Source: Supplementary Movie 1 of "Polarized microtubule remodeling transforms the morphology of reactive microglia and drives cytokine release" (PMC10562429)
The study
The authors culture primary microglia from neonatal mouse brains, stimulate them with the bacterial product lipopolysaccharide (LPS), and examine their shape, microtubules and cytokine release.

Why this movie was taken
Microtubule orientation is hard to read in fixed cells, so growing ends were followed live. Cells were infected with a virus (AAV) encoding MT+TIP-GFP, a peptide that binds growing microtubule plus-ends, fused to a fluorescent protein; the signal appears dark on a light background. Top row: control cell. Bottom row: cell treated with LPS for 24 h before imaging. Left: raw images; middle: the same images with detected MT+TIP spots marked (magenta); right: the same images with tracks generated by TrackMate software (coloured lines; the colour code is not stated). Spinning disk confocal, 1 frame per second for 5 min; clock in mm:ss. Scale bars 10 µm.

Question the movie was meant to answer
Where do microtubule plus-ends grow, in which directions and how many, in a control and an LPS-treated microglial cell?

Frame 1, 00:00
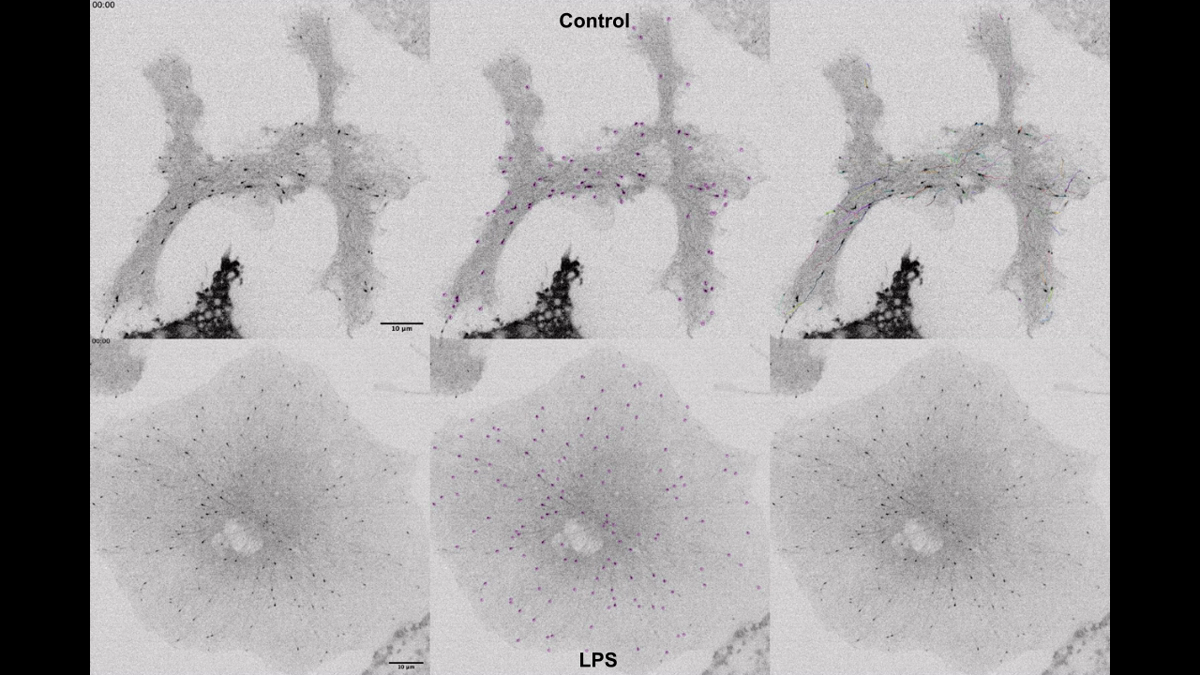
Microglia, the brain's resident immune cells, rely on microtubules to support their processes and carry cargo such as secretory vesicles. Each microtubule has a dynamic plus-end that alternates between growth and shrinkage. MT+TIP-GFP gathers only on growing ends, probably by binding EB proteins at the freshly added tubulin, so each comet is one elongating microtubule; paused, shrinking or stable microtubules stay unseen. Following comets therefore shows the direction of growth and, traced backward, where microtubules may originate: a single centrosome or sites scattered through the cytoplasm. LPS, sensed through TLR4, drives microglia into an inflammatory state, and the movie asks whether the array's geometry changes with it.

The control cell is branched, with several processes extending from a narrow body. Its comets lie mostly along the long axes of body and processes, some near the tips, and show no obvious common centre. After 24 h of LPS, the other cell is a broad, flattened disc, roughly 100 µm across. Its comets are spread from centre to margin and aligned like spokes around a region beside the pale, probe-poor area that is probably the nucleus. That suggests a centrosome-like organizer, but a single frame gives alignment rather than direction, so outward growth still has to be shown.

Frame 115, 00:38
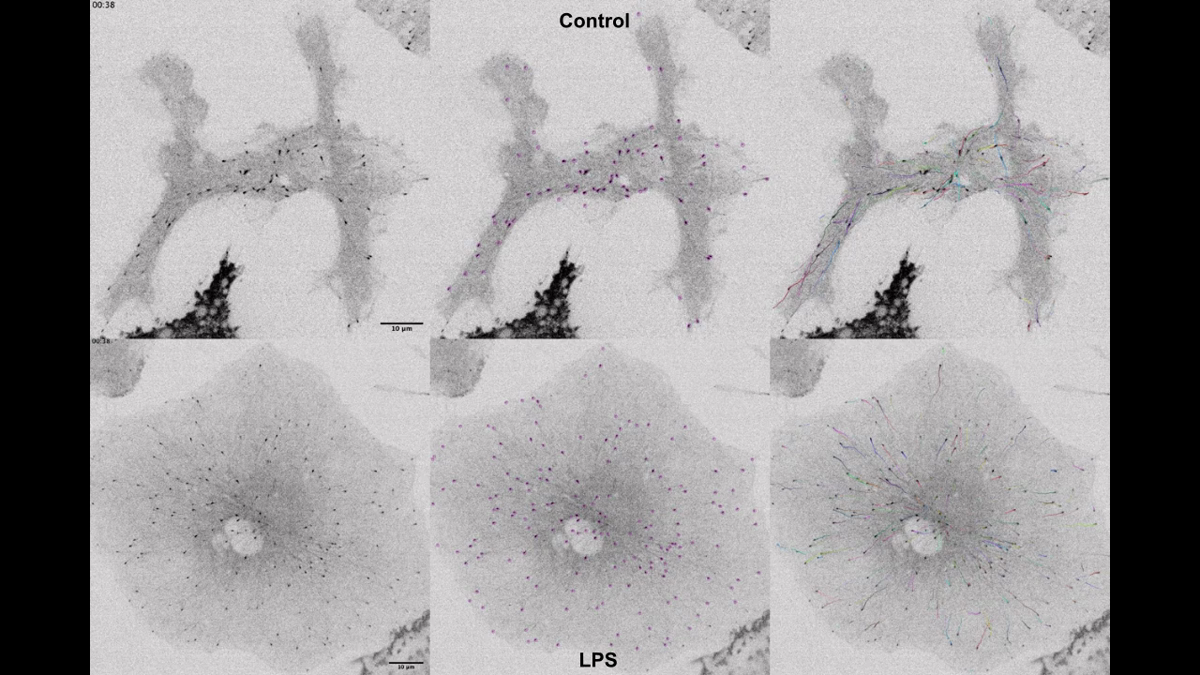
In the LPS-treated cell, microtubules grow outward from the central region, supporting the centrosome-like organizer suggested earlier. Tracks radiate on nearly all sides, and several peripheral comets sit at the outer ends of their trails, so plus-ends are advancing toward the margin. Comets still populate the centre after 38 s, so new growth probably keeps starting there, by nucleation or by rescue of shortened microtubules. Individual plus-ends advance at about 0.3 µm/s, plausible for tubulin addition in mammalian cells.

The control cell sends its plus-ends apart from a small zone in the body, beside a faint pale oval that is probably its nucleus. On one side of this zone tracks run along the body into the oblique process; on the other they cross the oval toward the upper, lateral and broad processes, so about four in five growth events head away from it. That suggests a perinuclear organizer here too, with its fan squeezed into streams by the cell's shape. Polarity is not uniform: from about 00:27 one plus-end in the oblique process grows several micrometres back toward the body. Many tracks first appear far from the zone, so local starts or rescues along the processes remain possible.

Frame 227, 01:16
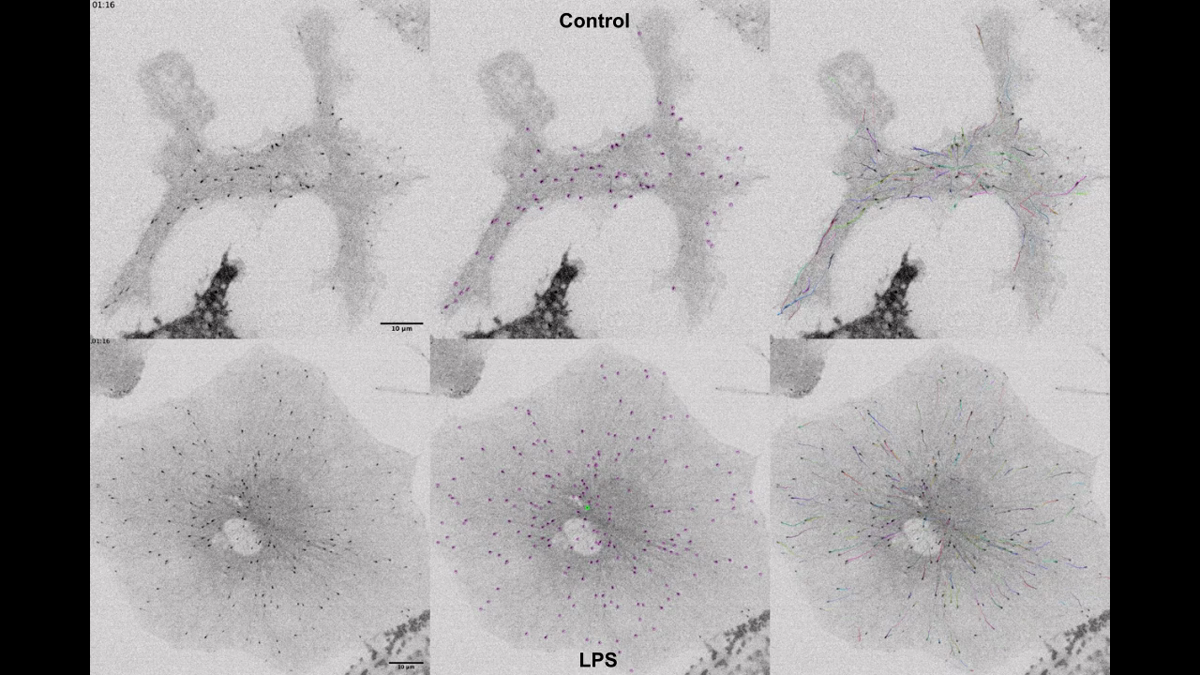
In the LPS-treated cell, individual growth events turn over while the radial array persists. Most trails from 38 s earlier have been replaced by new ones, yet these still fan outward on nearly all sides, with comets both around the centre and close to the margin. A stable focus that keeps restarting growth fits this better than one synchronized burst. Whether each comet is a newly nucleated or a rescued microtubule remains unresolved, so a centrosome is still an inference.

The control cell keeps growing microtubules away from the zone beside its pale oval. One stream runs into the oblique process, with several comets now near its tip, and another follows the body's upper edge toward the upper process. The broad process goes on receiving comets until the last few seconds, then looks nearly empty just as the cell and its vacuole-filled neighbour blur, so loss of focus explains this better than a halt in growth. The bulbous process swells and changes outline while only a few comets enter it, around 01:04, so actin, rather than local microtubule growth, probably drives most of that reshaping.

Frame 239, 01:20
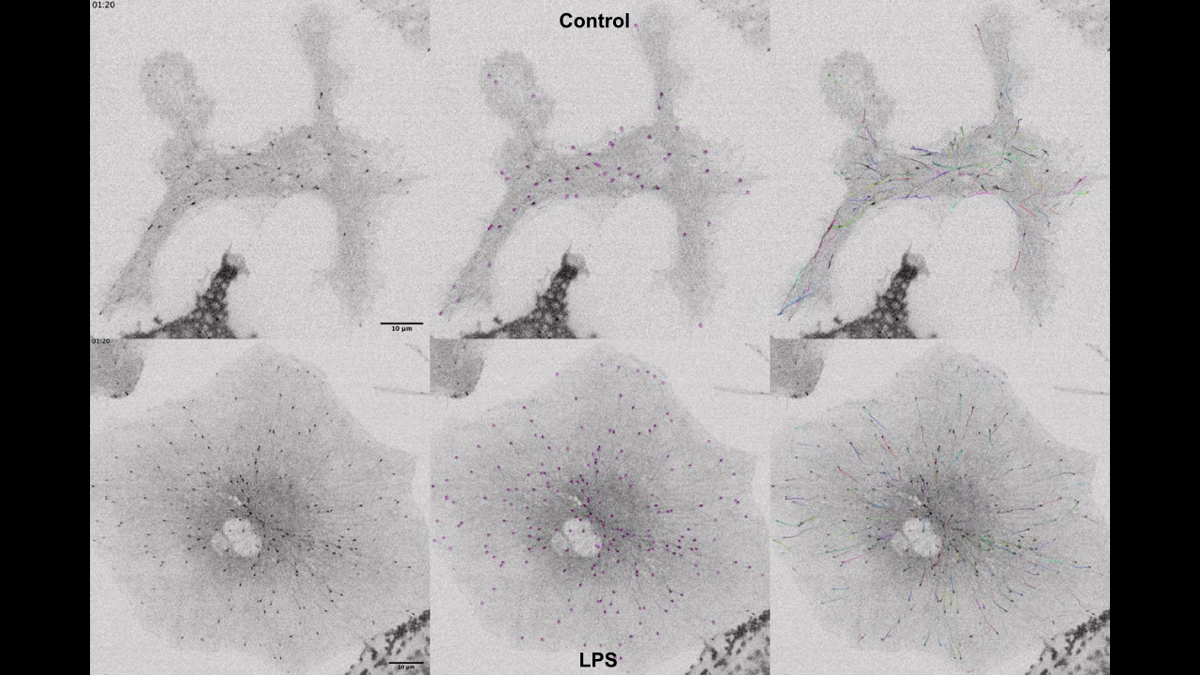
The LPS-treated cell keeps extending its radial array, and this four-second interval shows individual growth steps. A well-separated comet between the centre and the upper margin shifts outward by roughly one to two micrometres, about 0.25–0.5 µm/s, consistent with the earlier estimate and with outward-facing plus-ends. The overall geometry hardly changes. Some comets also cross the pale nuclear region, so microtubules probably grow over or under the nucleus rather than being fully excluded by it.

In the control cell, a plus-end in the long oblique process advances to the very tip, while the comets behind it thin. Some of those microtubules may have paused or begun shrinking near the cell edge, but the whole cell is blurring at the same time, so defocus is the likelier reason. A comet near the end of the opposite broad process and a few faint spots in the bulbous end show that growth still reaches both. In the body, comets on the two sides of the zone beside the oval keep moving apart, one set toward the oblique process and the other toward the opposite processes.

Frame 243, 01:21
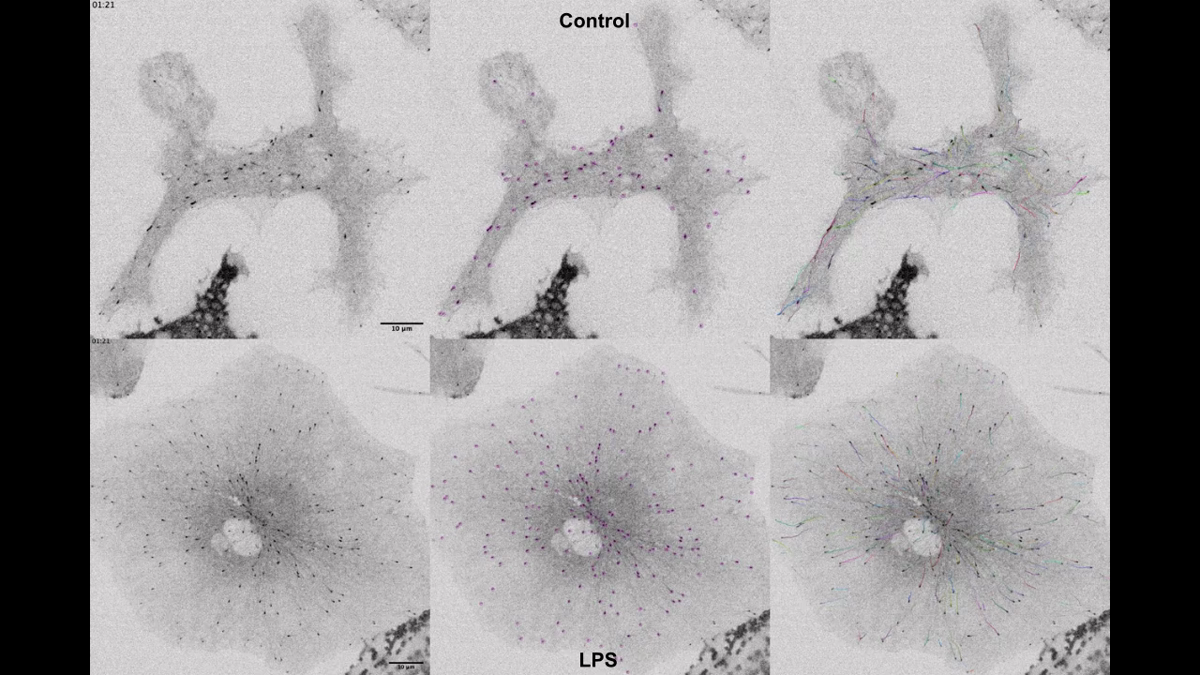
Microtubule growth itself barely advances in one second, and neither cell's array is reorganized. In the control cell, a comet in the broad process and another near the end of the long oblique process each move a fraction of a micrometre toward the tip, consistent with the earlier speed estimate.

The larger change in the control cell is probably optical. Its body, bulbous process and vacuole-filled neighbour all sharpen together, revealing pale compartments and crisper comets, so the focal plane likely shifted. The extra comets now visible in the body and processes therefore need not be new growth events. Their return supports defocus as the cause of the thinning just before, and the comet-poor look of the bulbous end may have been partly optical too.

The LPS-treated cell looks essentially unchanged, and its radial array remains intact while individual plus-ends advance by less than a micrometre.

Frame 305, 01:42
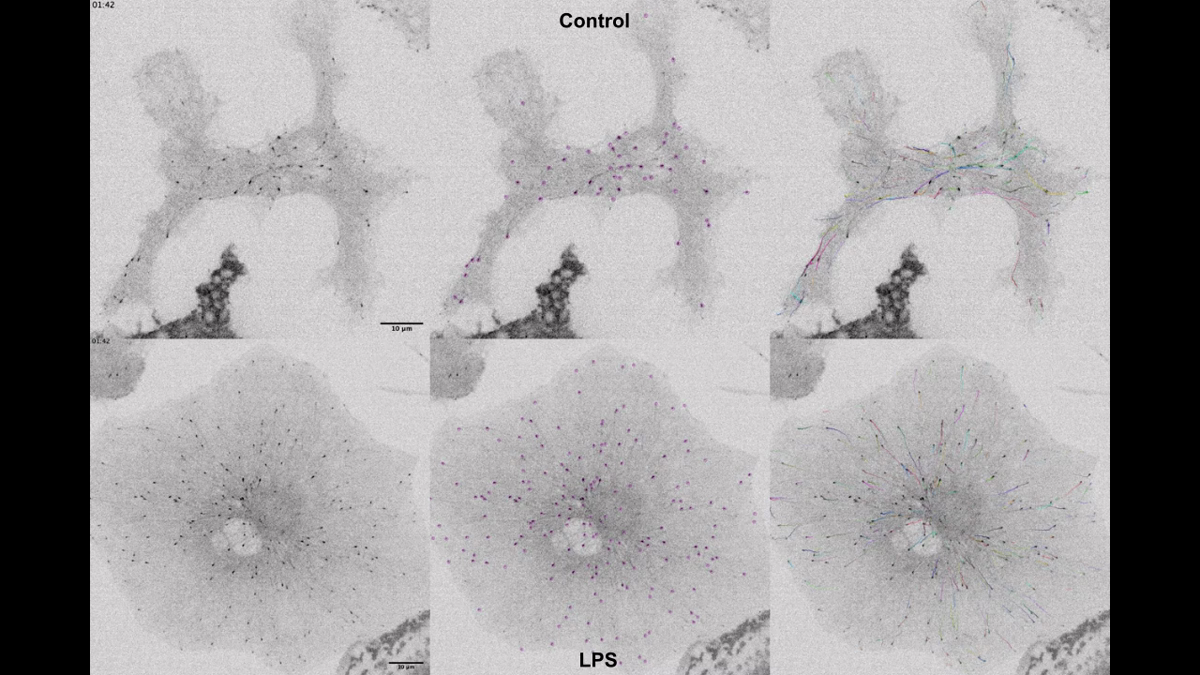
The LPS-treated cell maintains its aster while the individual growing ends turn over. New tracks still fan outward over 21 s, and their inner ends converge beside the nucleus, strengthening the case for a localized organizer that keeps seeding or rescuing microtubules there. Comets and tracks again overlie the pale nuclear area, consistent with growth above or below the nucleus.

The control cell continues to guide growth along its processes. Successive comets advance toward the tip of the oblique process, and others appear in the broad process, including near its end, so growth there had not stopped. In the body, comets line a shared curved path and part beside the pale oval, some heading for the oblique process and others crossing the oval toward the lateral and upper processes. Existing microtubules or bundles probably guide these streams out of one perinuclear zone.

The bulbous process and lateral spikes fade as the neighbour's vacuoles blur, pointing to another focus shift, so fewer comets there do not establish that growth stopped.

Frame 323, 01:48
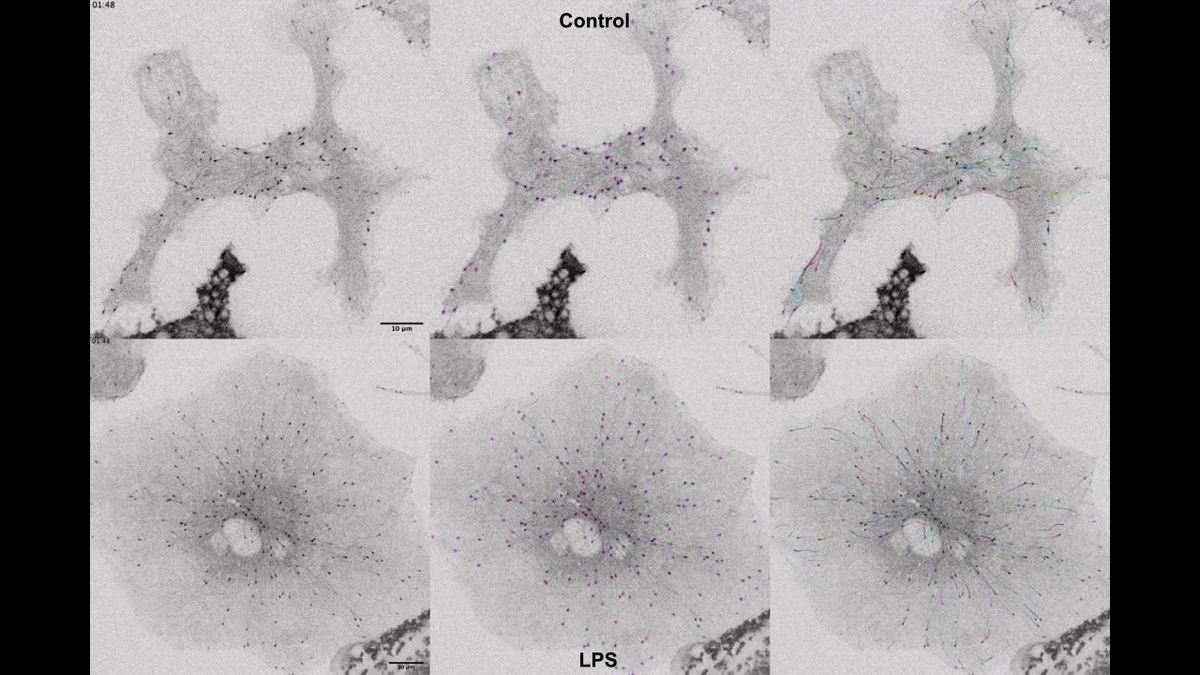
Microtubules in the LPS-treated cell keep growing outward from the perinuclear region, with many comets on nearly all sides and no change in the array's geometry over six seconds. A hazy pale patch, not evident at 01:16, now shows on the far side of the convergence zone from the large oval; sharper focus helps reveal it, but a vacuole moving or swelling into this plane would do the same. The oval itself keeps a constant outline of about 14 by 10 µm, the size of a nucleus, so comets crossing it still imply growth over or under the nucleus. The convergence point lies against its edge, where a centrosome is usually found, though none is labelled.

The control cell sends several plus-ends in single file along one side of the broad process toward its tip, probably guided by a shared bundle. Faint lengthwise fibres now visible in the body, perhaps weak probe binding along microtubules, support this idea. Comets inside the bulbous process show that microtubules also grow there, so its reshaping need not be the work of actin alone. Sharper focus, evident in the neighbour's vacuoles, probably accounts for many of the apparent extra comets, so their number does not demonstrate increased nucleation.

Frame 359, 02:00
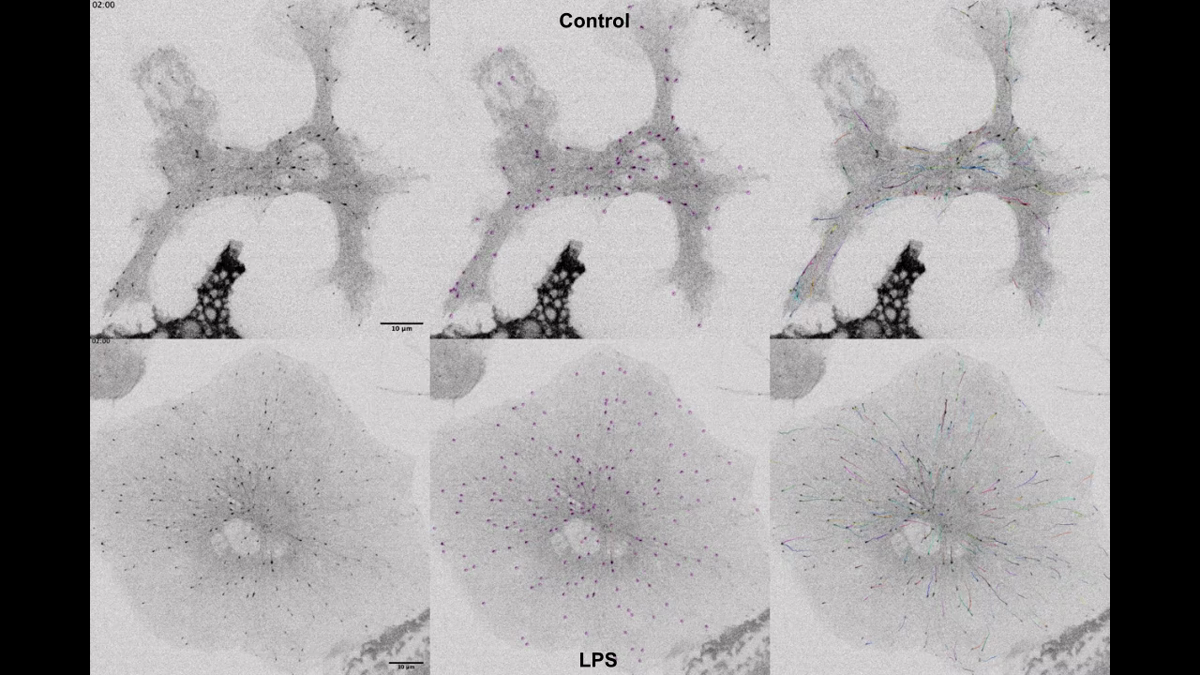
The LPS-treated cell keeps its outward-growing aster over these 12 s while individual plus-ends replace one another. Toward the upper margin, several comets advance in a line along nearly the same radial path, leaving overlapping tracks. New microtubules therefore probably follow existing ones here too, as they seem to in the control cell. Comets look fainter and somewhat sparser by the end, but the nucleus and the pale patches beside it blur at the same time, so a focus shift could explain this without reduced growth.

In the control cell, the pale oval, about 8–10 µm across, becomes distinct where the body meets two processes and is probably the nucleus coming into focus. Comets cross it toward the lateral side, while those on its other side run along the body toward the oblique process. The streams therefore still part beside the oval, even though the elongated body keeps them from looking like a round aster. The single file in the broad process has disappeared, while comets gather short of the oblique process's tip, so delivery of plus-ends to each process remains intermittent.

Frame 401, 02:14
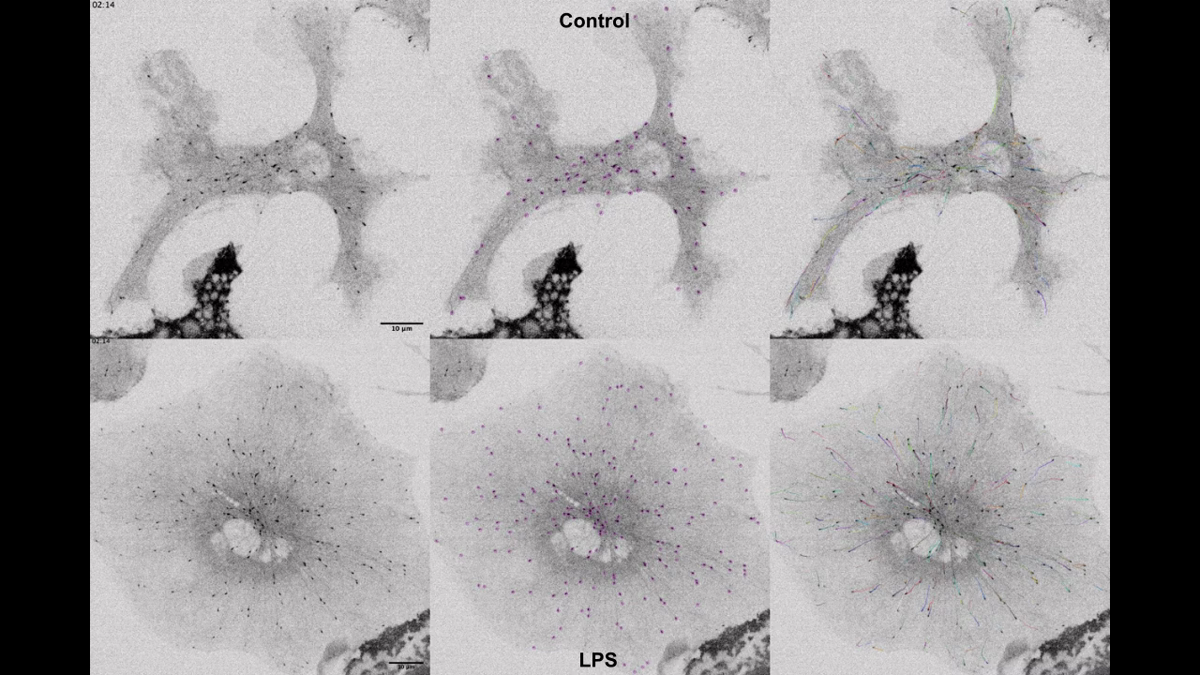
The LPS-treated cell keeps its outward-growing aster, with comets repeatedly filling the convergence zone beside the nucleus, so growth is still being restarted there. A narrow pale streak, already faintly present, becomes a distinct beaded rod about 8 µm long pointing toward this zone. It is probably a tubule or a row of small vacuoles aligned along the microtubules, though sharper focus may account for its clarity. From about 02:04 the upper outer margin becomes wrinkled and folded while the array behind it stays unchanged. This is probably actin-driven membrane ruffling, needing no reorganization of the microtubules.

In the control cell, plus-ends crowd the body on one side of the pale oval and leave that place in opposite directions, some along the body toward the oblique process and others past the oval toward the upper, lateral and broad processes. The oblique process thins to a few comets, mostly near its tip, while comets again line the broad process, so supply continues to alternate between them. The vacuole-filled neighbour pushes out a smooth lobe on the side facing the oblique process, probably another actin-driven protrusion.

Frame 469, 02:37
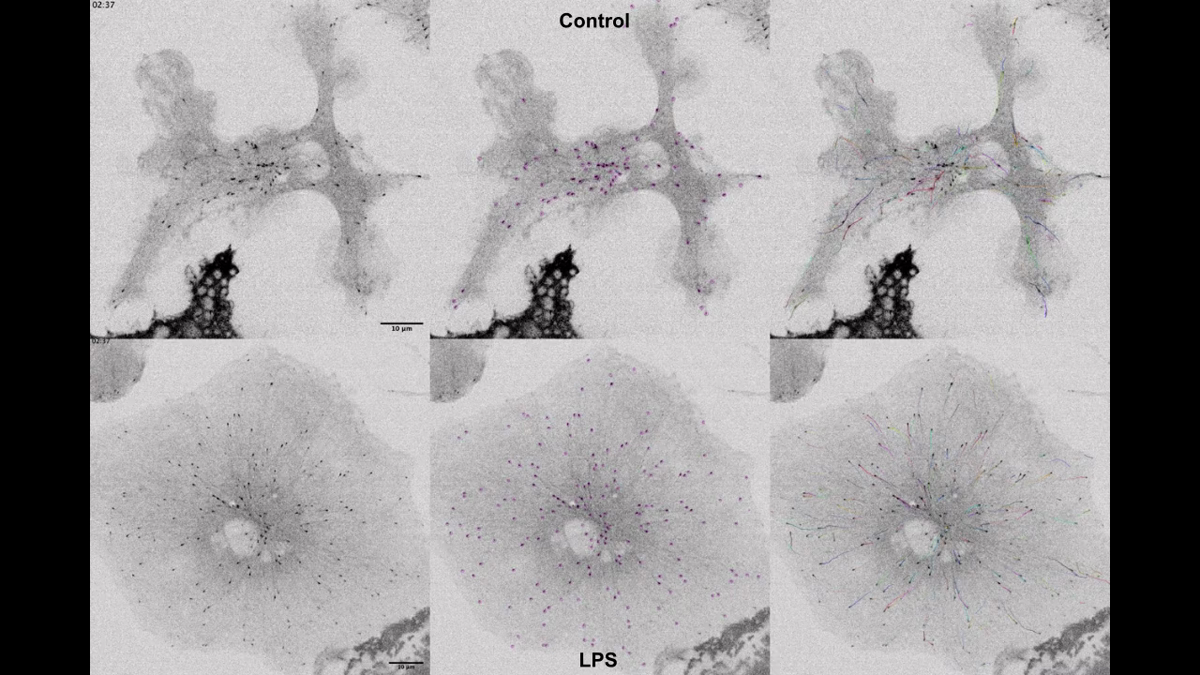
The control cell reshapes its edges while its microtubules keep growing lengthwise. A thin, ragged fringe spreads from the body into the concave bay beside the oblique process, and rounded lamellae widen beside the upper process and around the end of the broad one. These sheets contain few comets, so actin probably drives them, though a few plus-ends reach the fringe. The neighbour's lobe disappears within about 15 s, so that protrusion was transient or left the focal plane. In the body, comets crowd tightly beside the pale oval, and tracks leave this cluster both ways, toward the oblique and bulbous processes and past the oval to the others. A perinuclear site that keeps starting growth fits this better than bundles merely squeezed past the oval, which would carry plus-ends through rather than apart.

The LPS-treated cell renews its outward tracks without changing the array. Its pale rod shortens to a small round spot within about 10 s, so it was probably a transient tubule that retracted or tilted out of focus, not a lasting structure. The upper margin keeps changing its folds, again without visible rearrangement of the microtubules behind it.

